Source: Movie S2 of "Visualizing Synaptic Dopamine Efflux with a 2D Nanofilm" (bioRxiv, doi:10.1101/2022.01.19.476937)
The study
The authors grow rat primary midbrain dopamine neurons, co-cultured with cortical neurons, on DopaFilm, a glass-bound layer of carbon-nanotube sensors whose near-infrared fluorescence rises when dopamine is present. They use it to study dopamine release from axons and dendrites.

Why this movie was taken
It is the before-drug half of a pair filmed in an axonal arbor without and then with tetrodotoxin (TTX), which blocks action potentials. Here the buffer is normal ACSF, without TTX. Green is TH-GFP, marking putative dopamine neurons; in the paper's protocol this image is taken before activity imaging. The other colour (dark blue background, with some magenta) is probably the DopaFilm signal (ΔF/F), but no colour key is given. Neurons also carry the opsin ChrimsonR; the experiment used 561 nm light (5 pulses, 25 Hz), but the stimulus time in this movie is not stated. Widefield, 500 frames, about 0.11 s apart by the printed clock (0 to 54.89 s). Scale bar 10 µm.

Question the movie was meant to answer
Without TTX, does the sensor signal change around these axons, and if so where, when and over what area?

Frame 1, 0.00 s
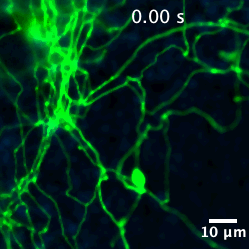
Dopamine axons from cultured midbrain neurons, marked by TH-GFP, run together as a thick fascicle and then defasciculate into fine, branching processes studded with small swellings, probably varicosities. In dopamine neurons generally, VMAT2 loads dopamine into vesicles at such sites. An action potential opens voltage-gated calcium channels, and the calcium entry triggers fusion at a subset of varicosities within milliseconds. Dopamine then spreads by diffusion until dilution and reuptake by the transporter DAT clear it. The DopaFilm beneath the cells should report that extracellular cloud, whereas TH-GFP, probably a still image taken beforehand, shows only where the processes lie. ChrimsonR lets light depolarize expressing neurons; with sodium channels unblocked here, spikes can travel through the arbor, the step TTX will later remove.

At this moment the arbor appears to be at rest. The probable sensor signal is low and patchy between the axons, with no halo around any branch. Faint extra signal tints the fascicle where its branches diverge, but one frame cannot separate low-level dopamine from baseline noise, and the strong TH-GFP could hide weak sensor changes there. The bright oval body, roughly 5 by 8 µm, is small for a dopamine soma and may be a large axonal swelling; its identity is uncertain.

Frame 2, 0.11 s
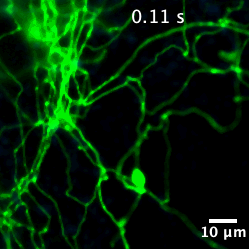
The arbor still shows no sign of a release event. The probable DopaFilm signal drops to almost nothing over the whole field in 0.11 s, by a similar large factor beside the axons and in the axon-poor area far from the fascicle. Dopamine clearance should be graded around its source: DAT removes it at dopamine axon membranes, and diffusion in free solution carries it only about 20 µm in this time. A drop this even is therefore probably a start-of-recording offset in the film, camera or baseline calculation, so the first frame's faint tint should not be taken as resting dopamine.

The faint signal where the fascicle's branches diverge has weakened with everything else, while a similar trace now shows at the fascicle's edge farther up. A site that shifts between neighbouring frames without a spreading halo looks like noise, so these two frames give no support for low-level dopamine at the branch point. The TH-GFP processes are unchanged, as expected of a still reference image, so they say nothing about activity.

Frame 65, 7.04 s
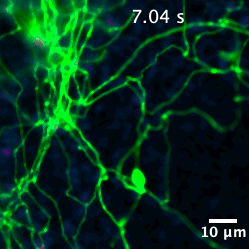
Part of the arbor probably released dopamine spontaneously, or a few of its axons did. By 1.21 s a strong DopaFilm signal, about 6 by 8 µm at its larger moments, appears beside the upper fascicle; it is bright again at 2.09 s, has weakened by 2.42 s, is gone at 3.52 s and returns near 4.4 to 4.7 s. Recurrence at one site fits repeated release from a cluster of varicosities, with dilution, DAT uptake and sensor unbinding ending each rise. Free dopamine would outrun this patch within a second, so the visible spot is probably just its concentrated core. A moving process or debris on the film remains possible. Light-driven spikes should recruit more of the arbor, so this looks unlike the stimulus response.

A second, weaker spot lies about 9 µm away, at the fascicle's edge, at 5.94 and 7.04 s. Another, a few micrometres wide, lights beside the base of a thick outer branch from 1.54 to 1.87 s, so a second axon may also have released briefly. The background also rises, more on the axon-rich side but also far from axons, so drift could explain it as well as spreading dopamine. Most other specks look like noise.

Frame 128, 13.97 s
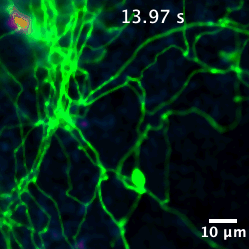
The same site beside the upper fascicle probably released dopamine again, for longer and more strongly. The probable DopaFilm signal there is undetectable at 11.66 s, appears at 11.77 s, peaks at the display ceiling near 12.87 and 13.64 s with dips between, and is weaker by 13.97 s, leaving a patch about 7 by 8 µm. Repeated, variable bursts at one place suit a varicosity cluster whose spikes, or spontaneous vesicle fusions, recruit differing amounts of dopamine; this film alone cannot say whether spikes are needed.

Weaker signals preceded it: one a few micrometres away at 8.14 s, the second spot at 9.35 s, and both areas at 10.56 s. Neighbouring release sites could do this, but the changing position also keeps a moving process or debris plausible.

The fascicle's branch point gives a patch a few micrometres wide that is clear at 11.99 and 12.10 s and fades by about 13 s. It overlaps the burst beside the upper fascicle, so two separate groups of varicosities probably released in the same second. The faint background changes little in the axon-poor area meanwhile, so these bursts do not raise dopamine detectably far away. No arbor-wide, stimulus-like response appears.

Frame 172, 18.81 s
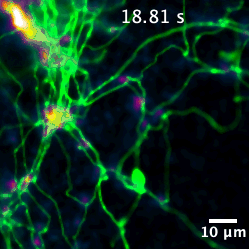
The arbor has now switched from local, sporadic release to what looks like near-synchronous release across many axons, probably because an action-potential volley invaded the branches. Within one 0.11 s step, from 18.70 to 18.81 s, DopaFilm signal appears along the upper fascicle, over a roughly 10 by 13 µm area at the branch point, and as separate spots on or within a few micrometres of branches tens of micrometres away. Dopamine diffusing from one source would fade smoothly with distance, so these spots on axons, with dark stretches between and a dark axon-free area, point to many separate release sites. ChrimsonR stimulation is the likely trigger; a spontaneous network burst remains possible.

The site beside the upper fascicle was silent at 14.74 and 15.62 s, then rose from about 16.1 s, reached the display ceiling by 16.72 s and stayed bright until the volley. Two bright cores a few micrometres apart shine together near 18.1 s, which suits neighbouring release sites better than one drifting particle. The branch point also flickers from 15.62 s and peaks at 17.71 s, then has faded by 18.70 s. Both therefore began over 2 s before the rest, so something else started them; weak spontaneous release is likely.

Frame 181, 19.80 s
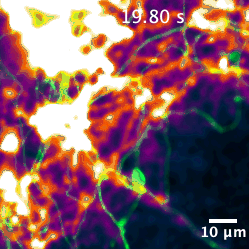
The arbor is now in full evoked release: dopamine leaves many varicosities within about 0.1 s, then spreads between and beyond the axons. By 18.92 s DopaFilm signal is at the display ceiling along the upper fascicle, at the branch point and on distant branches, while the gap enclosed by the arching axons stays mostly dark. By 19.14 s that gap has filled, a distance and delay that fit diffusion. The saturated area is largest near 19.3 s, yet the total lit area still grows by about a tenth between 19.14 and 19.80 s. This speed and reach strongly suggest spikes driven by the ChrimsonR pulse train, which would last under 0.2 s.

Release is uneven. The fascicle's neck stays weaker than the regions it connects, and several TH-GFP processes show little or no signal, perhaps conducting stretches, dendrites or silent varicosities; in the striatum, release is detected at only 20–30% of varicosities (PMC9937654). The axon-poor area stays dim but not flat: its signal climbs slowly, and 22 to 35 µm from the first lit sites the rise lags by roughly 0.6 s. That graded delay is the mark of dopamine diffusing outward and diluting. Some outer hotspots already fade by 19.80 s, so clearance is probably overtaking release there.

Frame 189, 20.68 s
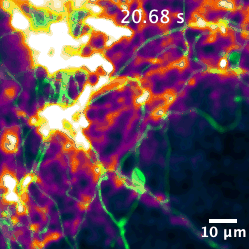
Clearance now outweighs release across the arbor. Between 19.80 and 20.68 s the DopaFilm signal falls steadily: outer hotspots drop below the display ceiling, the gap inside the arching axons dims, and saturated areas along the upper fascicle and at the branch point shrink. No new hotspot appears, as expected if a brief spike volley has ended. DAT uptake and dilution into the bath probably both contribute. The ceiling hides any decay in the brightest zones, so their persistence need not mean slower clearance.

As the axons dim, the axon-poor area still brightens slightly, and its farthest part peaks only near 20.7 s, over 1 s after the axonal peak. Dopamine is therefore still moving outward while its source declines, so dilution by diffusion is part of the clearance seen here. The hotspots themselves fade largely in place. Freely diffusing dopamine should blur micrometre-scale hotspots within a fraction of a second, so their sharpness suggests slow sensor unbinding, dopamine held in narrow spaces between axons and film, or residual release; uneven sensor response could also contribute. Fixed streaks persist inside the gap, so diffusion alone may not explain its filling, as I proposed; fine axons not visible by TH-GFP may also release there.

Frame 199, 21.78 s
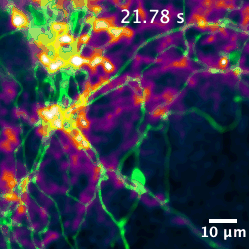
The arbor keeps clearing dopamine, and its densest zones are now visibly included. Between 20.68 and 21.78 s, the saturated DopaFilm areas along the upper fascicle and at the branch point shrink and break into separate hotspots, many about 2 to 4 µm wide, including a row across the fascicle's lower end. These probably mark clusters of varicosities that released most dopamine, although patchy sensor response could give the same pattern. The hotspots fade in place while the signal between them falls too, so there is no sign of renewed release. The axon-poor area behaves differently: its faint signal barely falls while the signal next to the axons drops by more than a third, as expected if dopamine that has diffused out there lacks nearby DAT and is still being topped up from the axons.

Clearance also looks uneven among the axons: the paired patches on the outer branches drop well below the ceiling, while a small spot beside a distant TH-GFP body keeps a bright core. Local differences in DAT uptake, trapped dopamine or residual release could explain this, but so could unequal peaks hidden by the ceiling. The decay over seconds probably combines uptake, dilution and sensor unbinding, which this movie cannot separate.

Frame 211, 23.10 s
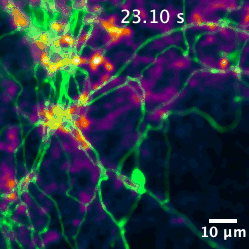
The arbor keeps clearing its evoked dopamine, but one site seems to be releasing again. Between 21.78 and 23.10 s the DopaFilm signal falls along the upper fascicle and the outer branches, the streaks between the arching axons grow faint, and the branch point loses its near-ceiling patches. The spot beside the distant TH-GFP body also dims, so its clearance was only delayed, or its peak higher, rather than blocked.

Against this decline, a hotspot about 5 µm across, just outside the fascicle's lower end, holds roughly steady until 22.66 s, then brightens by 22.88 s and stays bright at 23.10 s. Its neighbours a few micrometres away do not rise with it, which argues against a second arbor-wide spike volley or field-wide drift. A few varicosities there probably released spontaneously or asynchronously, perhaps driven by residual calcium; a local sensor fluctuation or a moving process remains possible. No visible TH-GFP axon clearly crosses it, so its source is unresolved.

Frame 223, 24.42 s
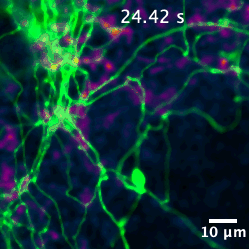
The arbor's dopamine is now mostly cleared, and the local release just outside the fascicle's lower end was brief. That hotspot begins to dim by 23.32 s, loses its bright core by 23.54 s and is only a faint trace at 24.42 s, as expected if a few varicosities released a small extra amount of dopamine that uptake and dilution then removed. The sensor can evidently lose much of its signal here in about half a second, so slow unbinding alone probably does not set the seconds-long decay elsewhere.

Most of the upper fascicle and branch point dim quickly up to 23.76 s, then change little or rise slightly by 24.20 s before dropping again. This shared, small rebound looks more like baseline fluctuation than release. The spot beside the distant TH-GFP body outlasts its surroundings: it stood at about the same level as the fascicle-edge hotspots at 21.78 s but is now brighter than they are. A higher peak alone cannot explain that, so removal is probably slower there, or dopamine is trapped or still trickling out. The axon-poor area stays slightly above its resting level and declines more slowly than the axon-rich zones, as diffused dopamine would. The arbor has not fully returned to its resting signal.

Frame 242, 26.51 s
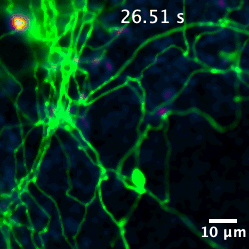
The arbor has cleared nearly all its evoked dopamine, about 7 s after the volley, and a separate local source has switched on. DopaFilm signal along the fascicle and outer branches falls smoothly and in place, leaving small traces at the fascicle's edge, its lower end and a few branch sites. The spot beside the distant TH-GFP body also almost disappears, so its dopamine was slower to clear rather than continuously released. The recovery shows that the film's response is reversible.

Against this low signal, a round spot about 6 to 7 µm across appears beside the upper fascicle. It is undetectable at 26.18 s and intense at 26.51 s, while nothing else rises comparably. It is centred where the bursts before the volley were, so it is probably the same source, which would make its bursts independent of the evoked response. A varicosity cluster releasing spontaneously could do this, but its compact, isolated outline with no visible halo keeps a moving process or debris plausible.

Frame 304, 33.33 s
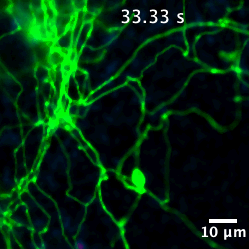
The arbor has finished clearing its evoked dopamine and is back to sporadic, local release. The last DopaFilm traces on the fascicle and branches are nearly gone by 28.82 s, about 10 s after the volley, and the field then stays as low as before it.

The source beside the upper fascicle first grows. Near 26.95 s it is at the display ceiling, and by 27.61 s its signal is an elongated patch about 12 µm long, with faint specks reaching toward the fascicle; it is weak by 28.82 s, flares once more at about 29.3 s and is almost gone by 29.92 s. Recruitment of neighbouring varicosities, or limited dopamine spread, would explain this growth and rapid loss; a moving process remains possible.

A weaker patch, about 8 by 4 µm, lies along the base of a thick outer branch: it appears at 32.12 s, is strongest at 32.23 s and is gone by 33.22 s. A similar spot lit there at 1.76 s, so this is probably a recurring site. Its alignment with a TH-GFP process suggests release from a short row of varicosities, either spontaneous or driven by a spike confined to few axons. The rest of the arbor stays quiet.

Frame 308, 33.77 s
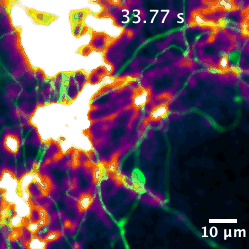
The arbor fires a second near-synchronous release, about 14.6 s after the first began. From quiet at 33.33 s, DopaFilm signal appears by 33.44 s on the upper fascicle, the branch point and separate outer-branch spots, with no build-up at the branch point, so the earlier precursor there is not required. Growth is steep until 33.66 s, then slows, which suits a 25 Hz, five-pulse train lasting about 0.16 s. Rapid repetition strengthens the ChrimsonR explanation, though network bursts could also recur.

The same hotspots return, and the fascicle's neck again stays weaker, so the release map seems stable: probably fixed varicosity clusters, or fixed patches of responsive sensor. Streaks between the arching axons reappear from 33.55 s, supporting fine unlabelled axons or uneven film over simple filling by diffusion. One spot beside a thin axon lags, faint at 33.55 s and bright by 33.66 s, perhaps because later spikes recruit it.

The second release is smaller. At the same delay of about 0.3 s, zones below the display ceiling reach only about three quarters of their first displayed level and the saturated area is about a third smaller, although the resting signal beforehand was similar. Partly depleted vesicle pools or a weaker volley could each explain this.

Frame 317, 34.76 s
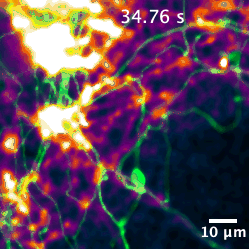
The arbor is clearing its second release, and dopamine removal outpaces new release at most sites less than 1 s after onset. DopaFilm signal barely changes up to 33.88 s, then falls: the paired outer-branch patches and the spot on a thin lower axon lose their saturated cores by about 34.3 s, the branch point shrinks and fragments, and streaks inside the arching axons fade in place. As before, DAT uptake and dilution probably share this work. Dilution is visible again: the axon-poor area keeps brightening faintly up to 34.76 s while the axons dim, with the longest delay farthest from them, so dopamine is diffusing outward.

Zones that never saturate peaked at about three quarters of their first displayed level, so less dopamine probably reached the film. Partial vesicle depletion is a good candidate: in mouse striatal slices dopamine release depresses strongly during stimulus trains, likely because initial release probability is high (PMC7319770).

Clearance is again uneven. The spot beside the distant TH-GFP body stays saturated, repeating its slow decay and pointing to a fixed local property. Against the trend, a spot a few micrometres wide beside a fine upper branch brightens steadily from 34.10 s. Late asynchronous release or dopamine arriving from neighbouring sites could explain it.

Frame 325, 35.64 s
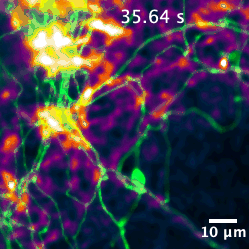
The arbor keeps clearing its second release, and the decline now reaches the densest release zones. Between 34.76 and 35.64 s the saturated DopaFilm area on the upper fascicle breaks up progressively, while the branch point shrinks to a narrow bright core. Outer-branch spots and the streaks inside the arching axons fade in place. There is no arbor-wide rebound, so removal by DAT and dilution continues unopposed by a new volley. The axon-poor area reaches its faint maximum only near 35.4 s, about 1.5 s after the axons peaked, so dopamine was still diffusing outward into it.

The remaining cores include a row across the fascicle's lower end, as after the first volley, which supports a fixed map of varicosity clusters or sensor response. The break-up comes about 2 s after onset, sooner than before, as expected if the peak was smaller and so crossed below the display ceiling earlier.

An elongated fascicle-edge site and the spot beside the distant TH-GFP body remain saturated. The late spot by the fine upper branch has stopped rising, so any delayed release there was brief.

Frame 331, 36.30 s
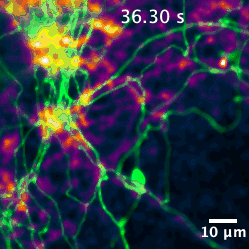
The arbor keeps removing dopamine from its second volley, and its densest release zones have now almost all fallen below the display ceiling. Between 35.64 and 35.86 s the saturated DopaFilm patches on the upper fascicle shrink quickly. By 36.30 s only a few small cores remain, and the branch point has no lasting saturated patch. A core there at 36.08 s is gone by the next frame, so it is probably fluctuation rather than new release.

The elongated fascicle-edge site also loses its saturation, so its earlier persistence probably reflected a higher peak or slower removal, not sustained release. The spot beside the distant TH-GFP body keeps a bright core, though smaller, while the late spot by the fine upper branch holds roughly steady.

Less than 3 s after onset, these zones are dimmer than at a similar delay after the first volley. In zones that never saturated, the signal takes a similar time to halve from its peak after each volley, a little over 2 s, so most of the difference comes from a smaller release rather than faster clearance. Vesicle depletion or a weaker volley remain the likely causes.

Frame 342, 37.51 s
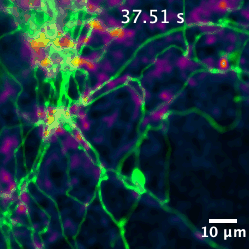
The arbor keeps clearing its second release, and the densest release zones now fall well below the display ceiling. DopaFilm signal barely changes until 36.52 s, then drops along the upper fascicle, branch point and outer branches together. By 37.51 s the branch point keeps only weak patches and the streaks inside the arching axons are almost gone. The axon-poor area, though dim, still holds most of its late peak, so it is clearing more slowly than the axon-rich zones. That fits DAT uptake at the axons plus dilution of dopamine that has diffused away, with sensor unbinding perhaps adding to it.

One site at the upper fascicle's edge brightens at 36.96 and 37.07 s while its neighbours fade, then dims again. A few varicosities may have released briefly, but a change this short could be sensor fluctuation.

The late spot by the fine upper branch now fades, so its delayed dopamine is also clearing. The spot beside the distant TH-GFP body finally loses its saturated core yet still outlasts most branch sites, as after the first volley, supporting slower local removal over sustained release.

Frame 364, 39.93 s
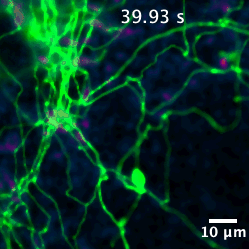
The arbor has cleared most of the dopamine from its second volley, about 6.5 s after onset. DopaFilm signal along the fascicle, branch point and outer branches falls smoothly and fades in place, as DAT uptake and dilution should make it do. The axon-poor area declines more slowly than the axons, as expected for dopamine that has diffused away from DAT.

Against the decline, a spot a few micrometres wide near where the arching axons leave the fascicle brightens by 38.28 s, peaks near 38.50 s and is weak by 39.16 s. A few varicosities on that axon probably released asynchronously or spontaneously; local sensor fluctuation remains possible. The source beside the upper fascicle also brightens briefly at 37.95 s and again near 38.6 s, so its irregular bursts probably continue under the falling evoked signal.

The spot beside the distant TH-GFP body regains a bright core between 37.6 and 37.95 s, then fades but again outlasts most sites. Slow local removal fits, though some residual release there is possible.

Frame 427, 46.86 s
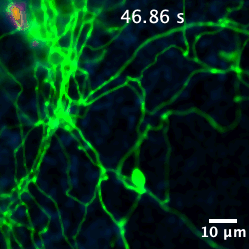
The arbor finishes clearing its second volley, and the independent source beside the upper fascicle is the main site that releases again. The last DopaFilm hotspots, including the one beside the distant TH-GFP body, are weak at 41.14 s and gone by 42.24 s, about 9 s after onset. DAT uptake and dilution have therefore restored the low resting signal at every evoked site, and no third volley follows here.

The source is undetectable at 43.34 s, then bursts three times: at about 44.3 s, most strongly at 45.76 s, close to the display ceiling and with an arm reaching several micrometres toward the fascicle, and again at 46.86 s. It dims to a faint trace between bursts. This has no consistent timing relative to either volley, so it is probably spontaneous release from a few neighbouring varicosities, each small cloud clearing in about half a second. A second spot about 10 µm away, at the fascicle's edge, is weak at 42.24 s and faint at 46.86 s. Its recurrence favours a fixed neighbouring release site, though a moving process remains possible.

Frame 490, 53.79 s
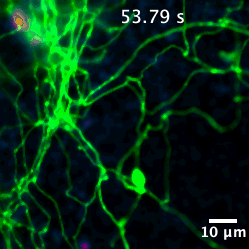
The arbor stays free of any widespread release, while the source beside the upper fascicle keeps switching on and off. Its DopaFilm signal is weak at 47.96 s, stronger at 49.17 s, undetectable at 50.38 s, intense at 51.48 s, faint at 52.58 s and strong again at 53.79 s. The spot at the fascicle's edge, now about 9 µm from it, joins the latest burst. Neighbouring varicosities may share some spikes or release independently, while dilution and DAT clear each burst within about a second. The main patch shifts by a few micrometres between bursts, so changing sets of varicosities or a moving process could each explain it.

The base of the thick outer branch, already active at 1.76 and 32.23 s, lights again at 47.74 s and more strongly at 51.59 and 52.14 s. Repeated signals in one short stretch of TH-GFP process favour real local release there. A weak patch also returns at the branch point from about 48 to 49.7 s, and a small, faint spot beside a far lower branch persists from about 52.7 s.

No third volley appears, although repeating the first interval would have placed one near 48 s and its slow decay would still show. This argues against a strict rhythm and suits two light-driven responses, without excluding irregular network bursts.

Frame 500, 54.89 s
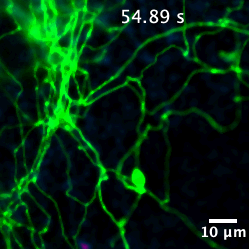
The arbor ends the movie at rest, with its independent source beside the upper fascicle fading once more. That source's DopaFilm signal loses its bright core by 54.01 s, thins by 54.12 s and is gone by 54.34 s, along with the fascicle-edge spot. Dilution, DAT uptake and sensor unbinding could clear a small dopamine cloud this quickly. A weak patch then appears about 4 µm farther from the fascicle at 54.56 and 54.67 s, and is gone by 54.89 s. A patch lit in about the same place at 48.73 s, so another fixed set of varicosities is the simpler reading, though a moving process or debris is not excluded.

The spot beside the far lower branch is still faintly present, weakening and returning over about 2 s, so weak local release is possible there.

Without TTX, this arbor shows two widespread, rapid and reversible release episodes plus irregular local signals at several recurring sites. Comparison with the TTX half must test which need sodium-channel spikes.

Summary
Dopamine axons carry spikes to varicosities, where calcium entry triggers vesicle fusion; diffusion, DAT uptake and dilution then clear the dopamine. DopaFilm probably reports this extracellular dopamine, while TH-GFP only maps the processes. At first the arbor was quiet except for sporadic signals, mainly beside the upper fascicle and, more weakly, at the branch point. At 18.81 s, signal rose at many separate sites within about 0.1 s and by 19.80 s covered most of the axon-rich field. This fits a spike volley, probably evoked through ChrimsonR, although a spontaneous network burst could do the same. Signal then reached the axon-poor area faintly and late, with a delay that grew with distance, as diffusing dopamine should. The hotspots fell largely in place and were nearly gone by 28.8 s. A second, smaller volley began at 33.44 s, returned at the same hotspots and cleared by 42.2 s. A few sites brightened alone during the decays, suggesting late or spontaneous release. The source beside the upper fascicle kept its own irregular timing, and the arbor ended at rest.

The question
Yes: without TTX, the probable DopaFilm signal changes strongly and reversibly around these axons. Two widespread episodes begin at 18.81 and 33.44 s. The frame at 19.80 s shows the reach: clearly raised signal covers about two thirds of the roughly 90 µm field (just over half in the second episode), strongest at the upper fascicle, branch point and outer-branch hotspots. The axon-poor area rises only faintly, peaking over 1 s after the axons. Frames at 0.11, 26.51 and 54.89 s show low signal across the arbor, and 36.30 s shows decay. The movie answers where and when clearly. Size is answered only partly, because the display saturates and lacks a colour key. It cannot show light or spike dependence alone. In the companion TTX recording of the same arbor, no widespread episode appears in 55 s, but local bursts continue at the fascicle edge, the branch point and beside the oval body. This suggests that the volleys need sodium-channel spikes and some local release does not, although display scales and stimulus times may differ between the two films.

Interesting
1. A source beside the upper fascicle switches on irregularly (for example 1.32, 12.76, 26.51 and 45.76 s), and the branch point and the base of a thick outer branch also flicker repeatedly. Bursts recur at a few fixed, neighbouring positions, and under TTX similar ones occur at the fascicle edge and branch point. Spontaneous, spike-independent release is therefore the best reading; action-potential-independent dopamine release is also proposed in the mouse striatum (PMC7319770). Confidence is moderate, since a moving process is not excluded. Test with calcium removal, vesicle-loading block and simultaneous axonal calcium and brightfield imaging.

2. Both volleys light the same hotspots, while the fascicle's neck and several TH-GFP processes stay weak and streaks appear where no TH-GFP is visible. The map's stability is fairly certain; its cause is not. Fixed active zones, unlabelled axons or uneven film could produce it. Apply uniform dopamine to map film response, then stain for TH, VMAT2, DAT and Bassoon or RIM.

3. The second response is smaller: zones that never saturate reach about three quarters of their first displayed level, although resting signal and decay time are similar. Vesicle depletion could explain this, as could weaker stimulation. Confidence that it is smaller is fairly high, but in the cause low. Vary the interval between volleys and measure unsaturated ΔF/F.

